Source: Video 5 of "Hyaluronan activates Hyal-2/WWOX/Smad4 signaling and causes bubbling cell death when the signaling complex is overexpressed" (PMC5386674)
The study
The authors treat cultured cells with hyaluronan (HA), a large extracellular sugar polymer, and test how it affects the proteins Hyal-2, WWOX and Smad4, where they go and whether they associate.

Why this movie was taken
It is one of a set of time-lapse three-protein FRET recordings. Human prostate cancer DU145 cells were transiently transfected with ECFP-Smad4, EGFP-Hyal-2(-sp) (a cytosolic form without the GPI anchor) and DsRed-monomer-WWOX, cultured overnight, then given HA (25 µg/ml). Single panel. Colour shows FRETc, the calculated energy transfer from ECFP via EGFP to DsRed, not the amount of any one protein; the printed scale, labelled DeltaF/F, runs from black/purple (low) to pale yellow (high). Coloured ellipses are analysis regions (ROIs); some labels repeat. The printed clock, read as minutes:seconds, runs to about 1440 min over 97 frames (about 15 min apart; the caption says 20 min). Scale bar 50 µm.

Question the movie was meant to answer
After HA is added, does the FRET signal between the three tagged proteins change, and if so when and where?

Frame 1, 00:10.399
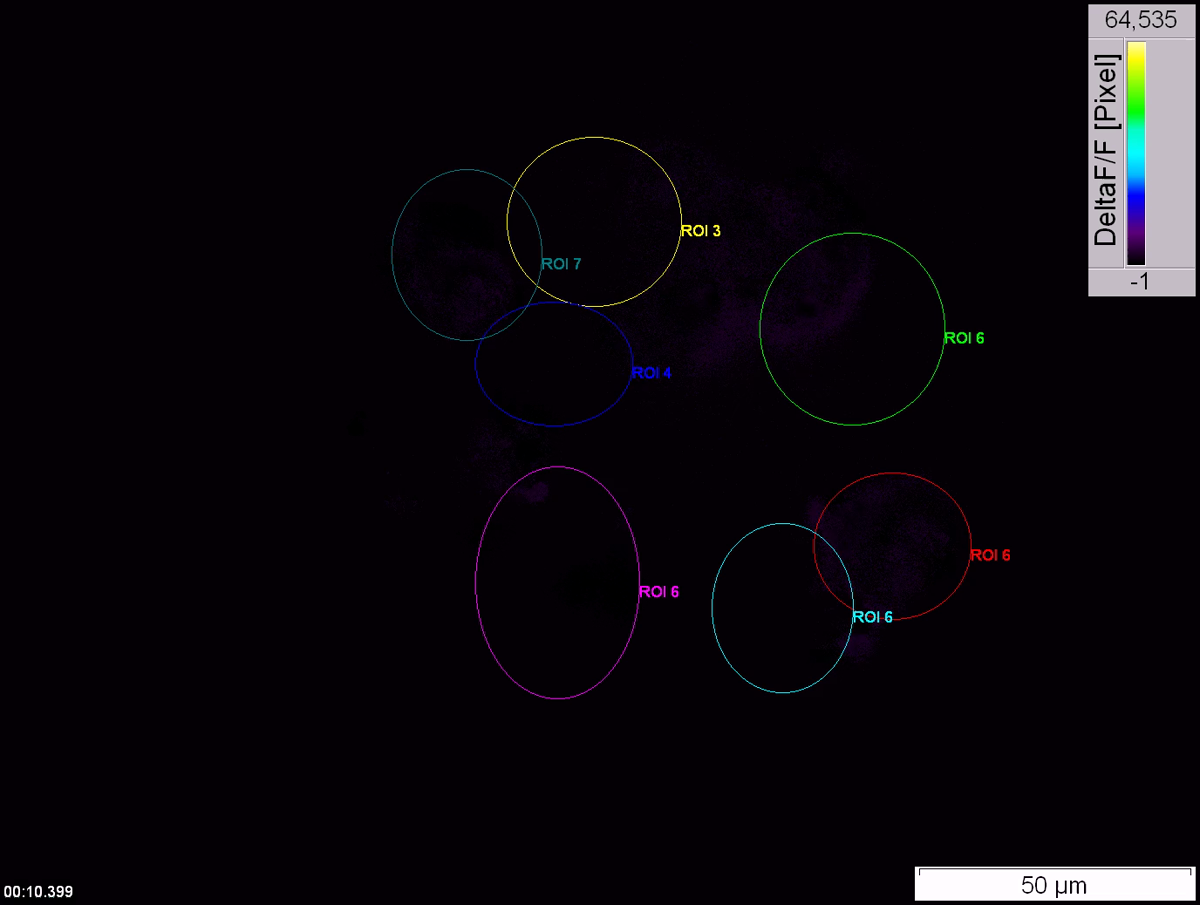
These DU145 prostate cancer cells carry three tagged partners of a proposed hyaluronan pathway. Hyal-2 normally sits at the cell surface on a GPI anchor, where it can bind hyaluronan; WWOX is an adaptor whose WW domains grip proline-rich motifs; Smad4 is the shared Smad that shuttles into the nucleus and helps control transcription. In earlier work from this field, hyaluronan engaging surface Hyal-2 drove a Hyal-2/WWOX/Smad complex toward the nucleus. The Hyal-2 here is cytosolic, so extracellular hyaluronan probably cannot bind it directly; endogenous surface receptors would have to relay the signal. Energy passes from ECFP through EGFP to DsRed only when neighbouring tags lie within about 10 nm, so the experiment asks whether hyaluronan draws the three proteins together.

At about 10 seconds, the cells show almost no such proximity. A few hold a weak, diffuse signal near the bottom of the scale, in bands around darker ovals that are probably nuclei, suggesting slight cytoplasmic association or residual spectral bleed-through. Most of the other regions are close to zero. This doesn't mean the proteins are absent: they may be present but apart, some cells may lack one of the three constructs, and a DeltaF/F scale may set the starting level near zero.

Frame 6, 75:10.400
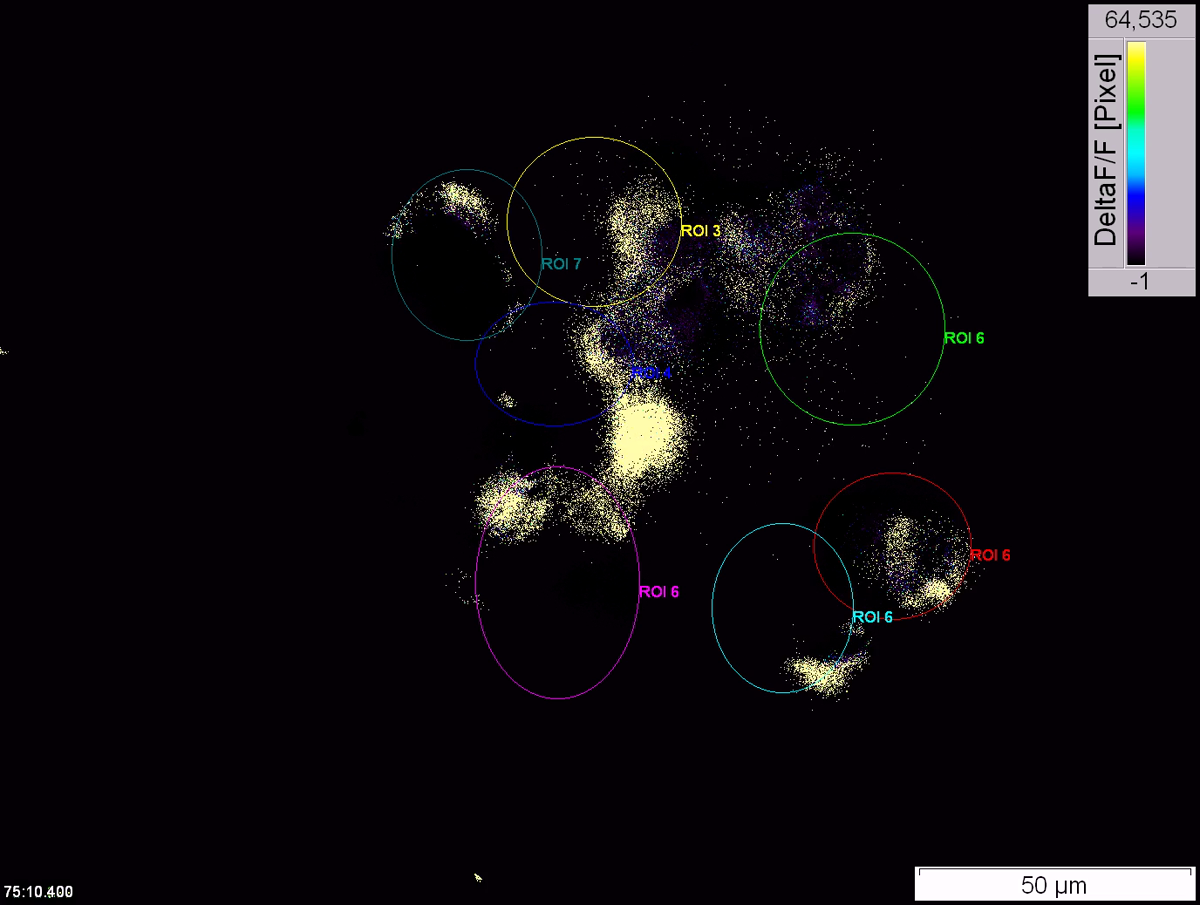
The DU145 cells carry FRETc from early on, so the apparent lag says little about when Smad4, Hyal-2 and WWOX meet. Through 30 minutes every view sits near the scale floor, but spots raised in one of these views tend to fall below background in the others, as expected if the first three frames were averaged to set the baseline. The companion bright-field recording of this field already shows FRETc in several of the same cells by 15 minutes. A control expressing only the three fluorescent tags also first lights up at 45 minutes, though over about a tenth of the area.

By 45 minutes signal saturates in a crescent along the outer edge of one cell and in a compact patch on another. The crescent then shrinks while several neighbours gain by 75 minutes. The rounded cell carrying the compact patch moves about 13 µm meanwhile, at the end of a loosely attached chain, so cells entering near-zero-baseline ground produce much of the jump. Nuclear entry cannot be judged here.

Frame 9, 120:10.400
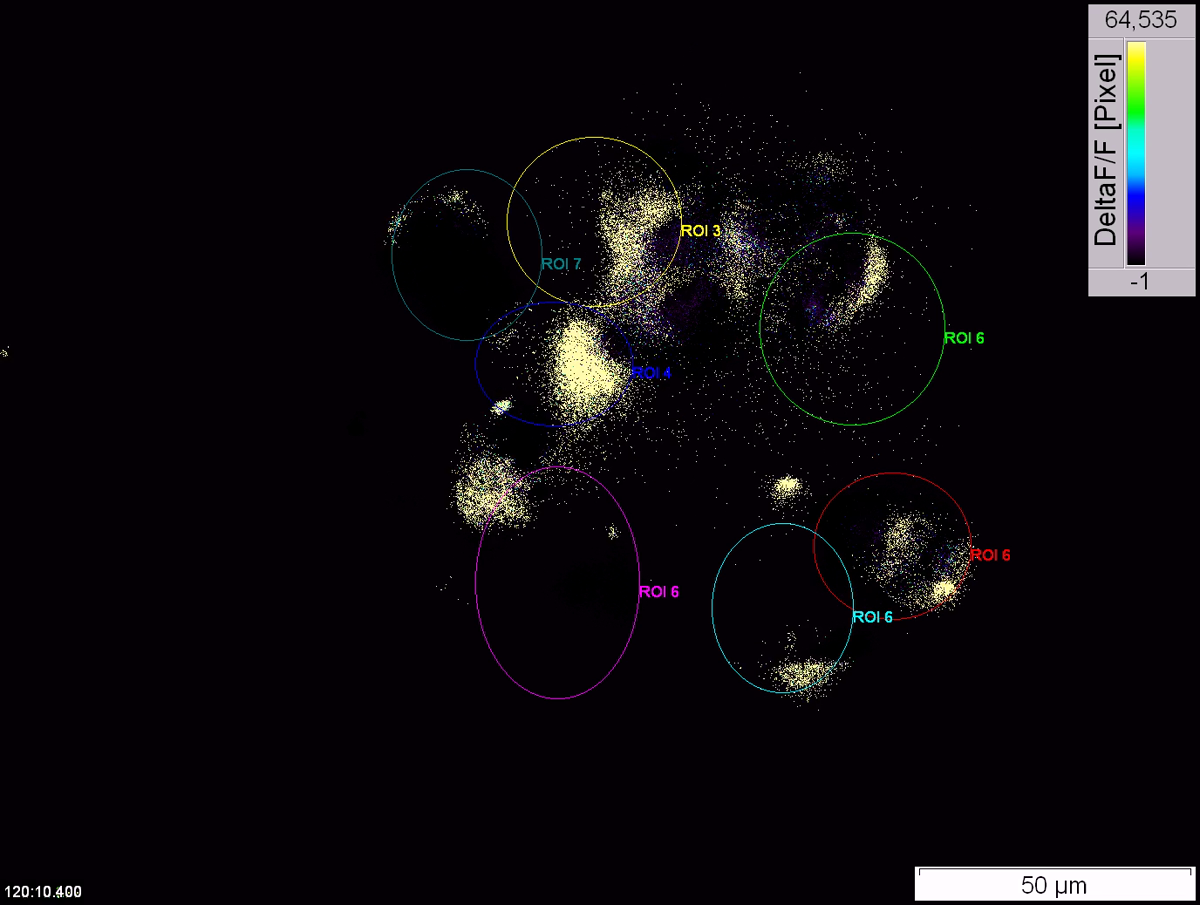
The DU145 cells do not raise FRETc together; the strongest signal changes place, probably because a cell moves. A rounded, cell-sized body about 14 µm across holds saturated signal through 90 minutes. By 105 minutes its original site is emptying and the signal has merged with the neighbouring crescent, and by 120 minutes it forms a compact mass roughly 15 µm away. A loosely attached, rounded cell rolling or crawling against its neighbour would explain this better than a protein complex crossing between cells, though one cell dimming as the other brightens remains possible.

Elsewhere, one cell builds a thin arc from 90 to 120 minutes, perhaps slow complex assembly or an advancing edge, while the earliest responder's crescent nearly disappears. Cytoplasm with measurable starting signal stays near the bottom of the scale. This strengthens the earlier doubt: near-zero baselines make newly occupied ground look like intense association, so these jumps do not yet show hyaluronan-driven binding.

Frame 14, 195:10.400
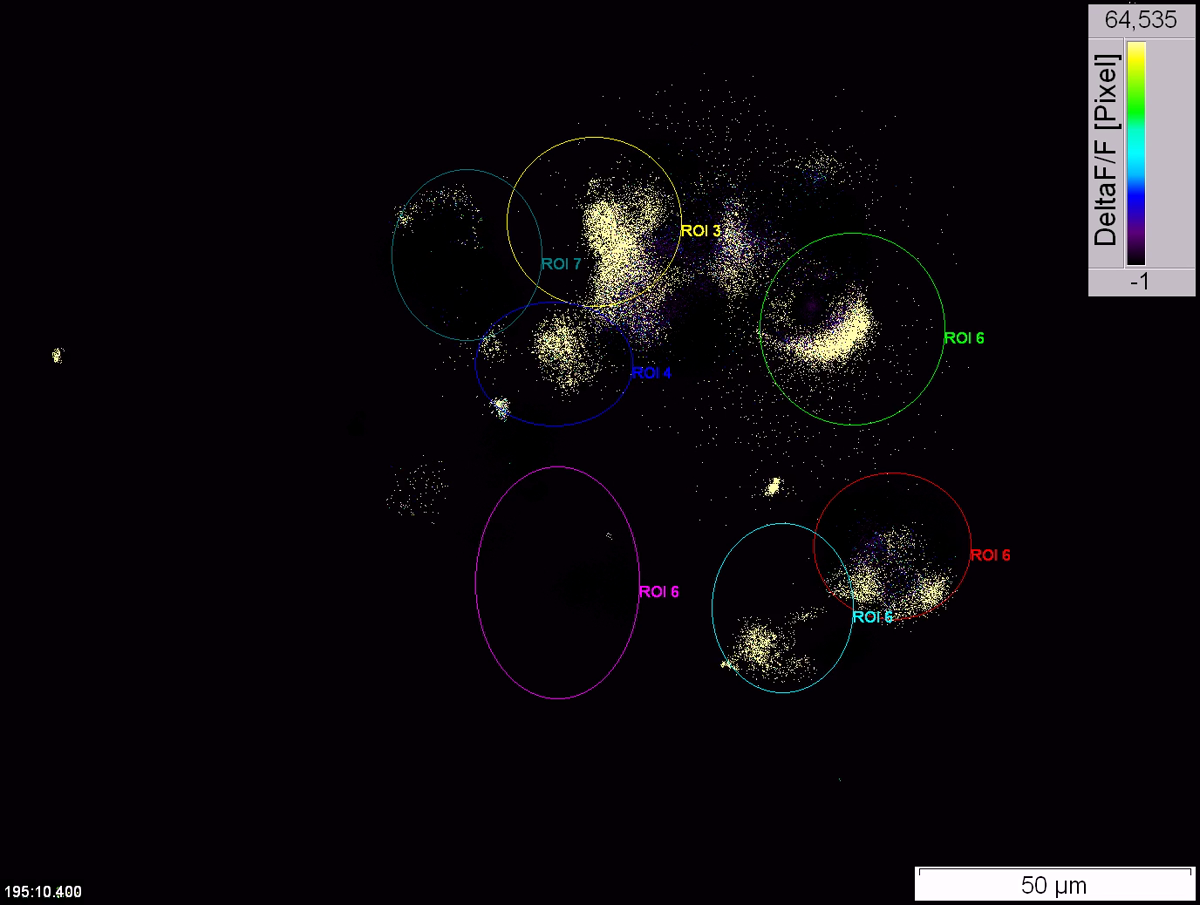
Two overlapping DU145 cells separate, which explains the compact mass splitting better than division or blebbing. The saturated mass holds through 135 minutes, widens at 150, and by 165 is two bodies about 13 µm apart; one nearly vanishes by 180 while the other stays, but weaker. In the companion bright-field recording, the body that vanishes is the rounded visitor, which slides toward the leftmost cells and lifts out of focus. The one that stays belongs to a settled neighbour.

The cell with the thin arc now gives the clearest sustained gain. Between 150 and 165 minutes its arc shifts along the cell, then thickens through 195, curving around a dimmer area. That area held starting signal, and the companion view shows FRETc across it, so its dimness does not mark a nucleus free of complex. The arc may report association, but an edge moving onto low-baseline ground would look similar. Elsewhere one patch drifts outward and fades as its cell leaves with the floating chain, so the cells still lack a common time course.

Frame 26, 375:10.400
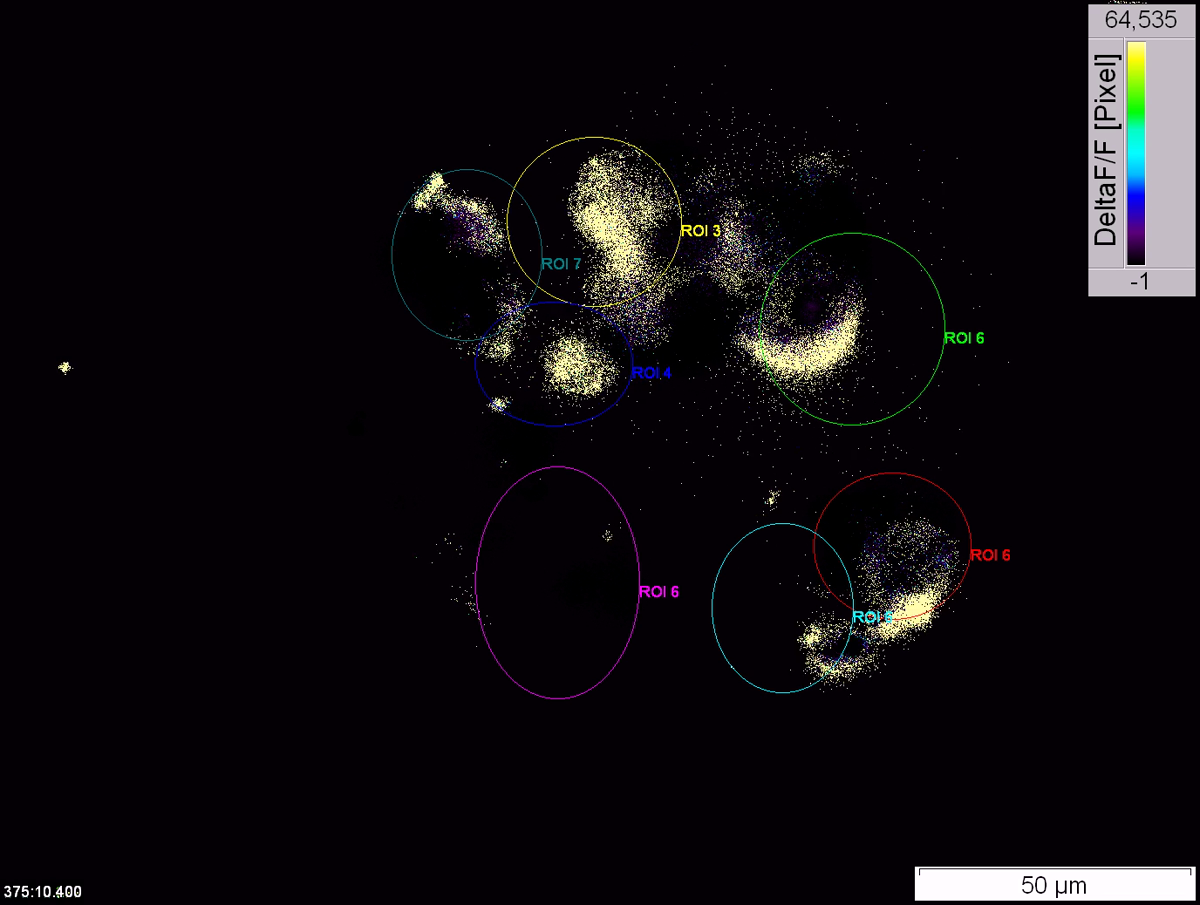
The more settled DU145 cells now sustain or build their FRETc gain, which would fit Smad4, Hyal-2 and WWOX gathering in the cytoplasm but does not prove it. The crescent-bearing cell stays in place for three hours while its arc lengthens. By 375 minutes the arc's outer margin reaches past the dense cell body in the companion bright-field view, probably over a thin edge with little starting signal; the dim area it encloses held starting signal and carries FRETc in that view. Two neighbours also gain, one spreading outward and one growing denser, and another builds a bright edge mainly after 315 minutes. Complex assembly could do this, but so could continued synthesis of the transfected proteins crowding the tags together; hyaluronan cannot be credited without untreated cells.

The lowest cell behaves differently: its signal swings back and forth by roughly 14–19 µm between half-hour views, alternating between a compact mass and a hollow ring, as a loosely attached cell that rolls, rounds and respreads probably would. Its neighbour meanwhile consolidates two patches into one band along its outer edge. Elsewhere a faint strand appears by 315 minutes and has largely gone by 375; floating, out-of-focus cells lie there in the companion view, so it is probably not a cell process.

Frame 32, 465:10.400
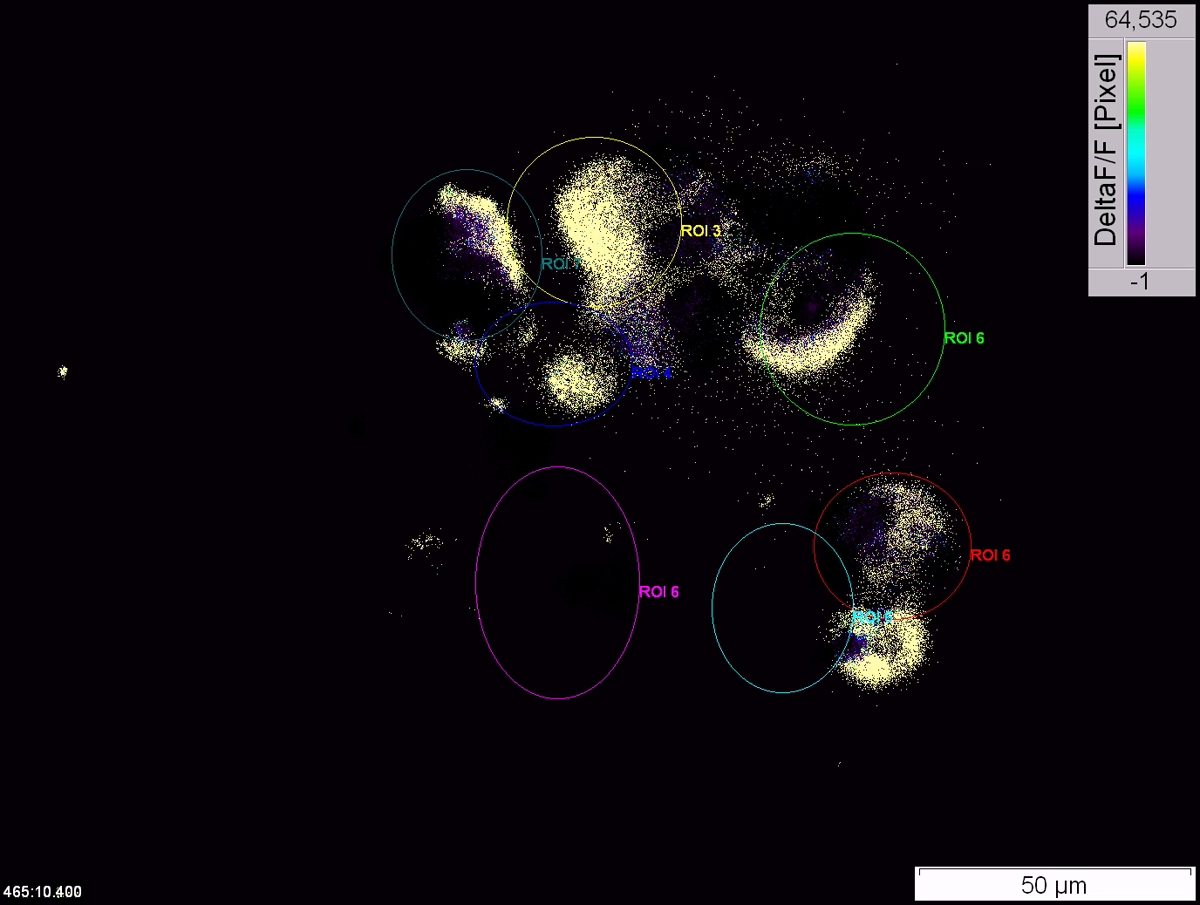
The DU145 cells now split more clearly into settled and mobile ones, and only the settled cells look like candidates for slow Smad4/Hyal-2/WWOX assembly. The large upper cell fills in denser and wider through 465 minutes, the compact patch below it holds, and the crescent-bearing cell keeps its place while its arc narrows and lengthens. The dim area inside the arc still cannot be read as a nucleus, because starting signal there suppresses the ratio. Its gain may be nearing a plateau, though a saturated scale would hide further binding.

The leftmost signal nearly disappears by 390 minutes, rebuilds at its outer pole by 420, then between 450 and 465 moves about 10 µm to the edge facing its neighbour. The companion bright-field view shows a tight group of cells here, with FRETc mainly in one member that lengthens toward the neighbour by 465, so reshaping probably explains this better than repeated assembly. The lowest cell still alternates between compact mass and ring, ending against its neighbour. That neighbour's outer band, which I called consolidated, proved transient: it disperses, returns at 405, then gives way to diffuse signal.

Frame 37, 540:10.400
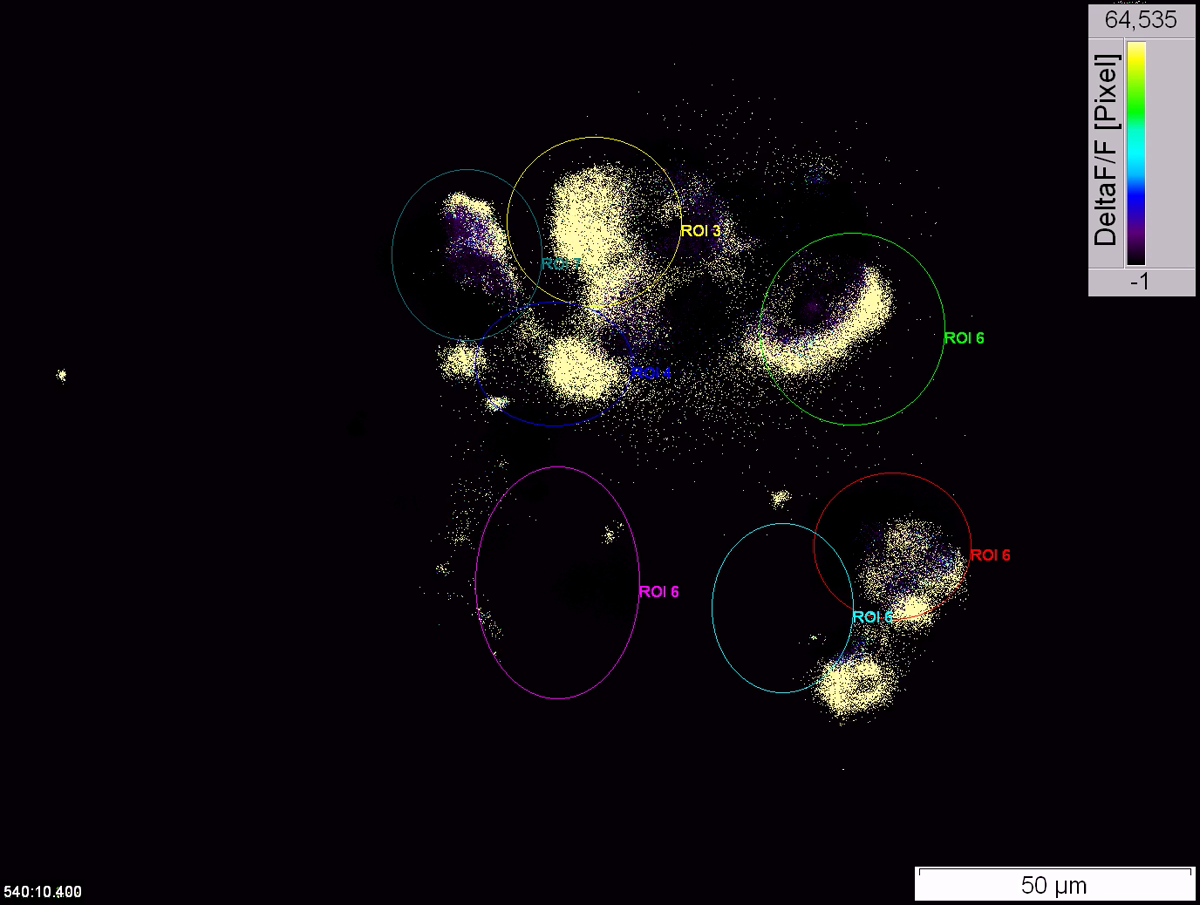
The settled DU145 cells keep adding FRETc, so the plateau I suggested for the crescent-bearing cell was premature. Its arc thickens from about 495 minutes, mainly at the end farthest from the other settled cells. The companion bright-field view now resolves two joined cell bodies here, with the arc skirting their outer margin, so the dim area inside is not one nucleus excluding the complex. The compact patch also grows denser and the large upper cell holds. Continued Smad4/Hyal-2/WWOX gathering in cytoplasm fits, as does rising tag expression or cytoplasm thickening into low-baseline pixels. A clear bubble also begins to swell between the upper cell and the compact-patch cell by 540 minutes. Hyaluronan acting on overexpressed Smad4/Hyal-2/WWOX has been linked to bubbling cell death (PMC5864757), but this bubble's origin is unknown.

The mobile pair looks mechanically active instead. The lowest cell separates from its neighbour by 495, is back against it by 510, then moves out again by 540, probably through weak adhesion and repeated rounding. The neighbour's signal meanwhile withdraws from its far side and brightens where it faces this cell, suggesting retraction or a shared contact. The leftmost cell's edge signal waxes and wanes, which fits edge remodelling better than steady assembly.

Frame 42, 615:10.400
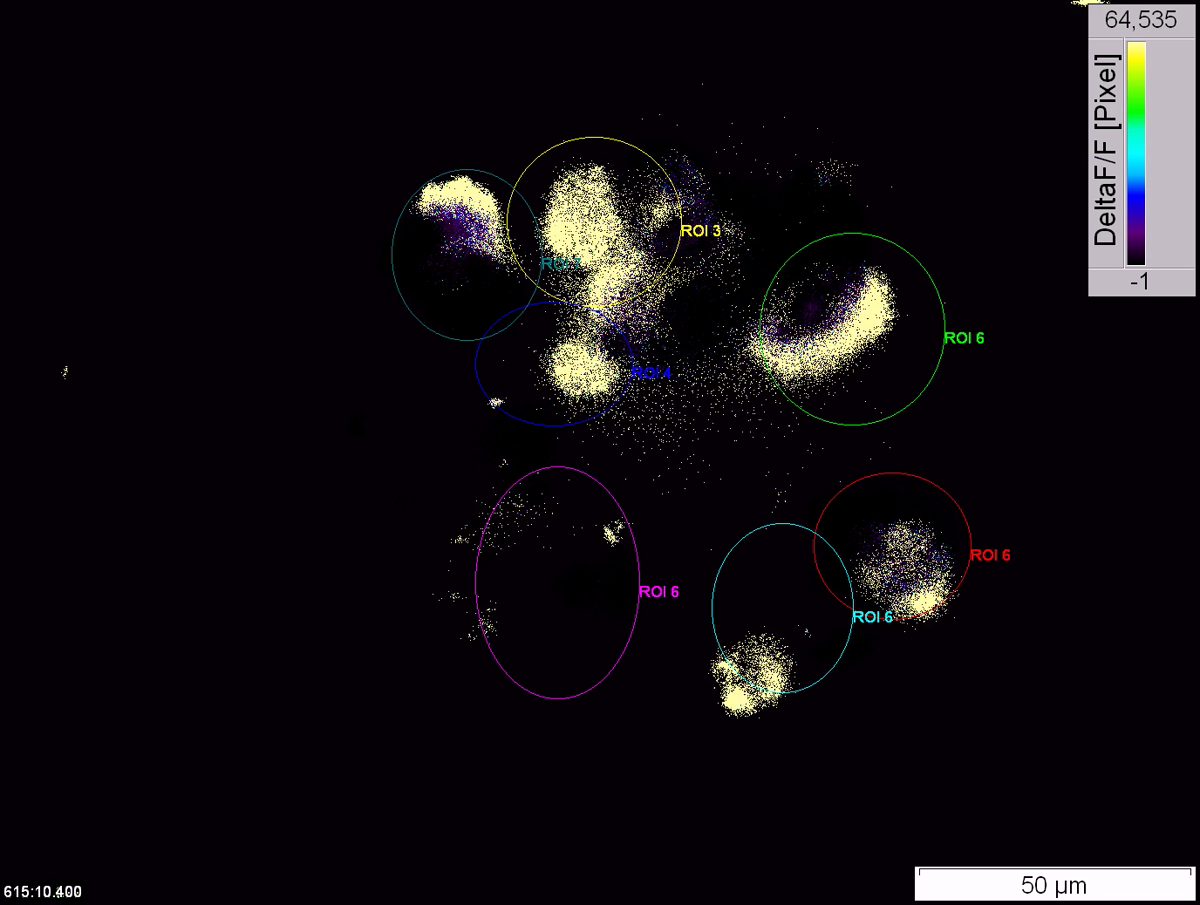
The lowest DU145 cell stops shuttling beside its neighbour and travels away, consistent with crawling or drift once adhesion is lost. It covers roughly 18 µm in 75 minutes, about two-thirds of that after 585. From 600 its strongest FRETc sits in small lobes on the advancing side, probably blebs or a thickened front entering low-baseline pixels; tag crowding there is also possible. The cell left behind dims at their former junction by 585, but its spot there brightens again with the partner gone, weakening my shared-contact suggestion.

The leftmost cell shifts its signal from the side facing its neighbour to a thick cap at its outer pole by 615, again suggesting edge remodelling or turning. A patch beneath it fades steadily and disappears. The companion bright-field view shows a separate cell there, intact at 585 and only a pale ghost by 615, so that cell has probably lost its contents and died.

The settled cells largely hold and the crescent stays broad. The dim area behind it, where starting signal was already present, gives no usable test of nuclear Smad4/Hyal-2/WWOX.

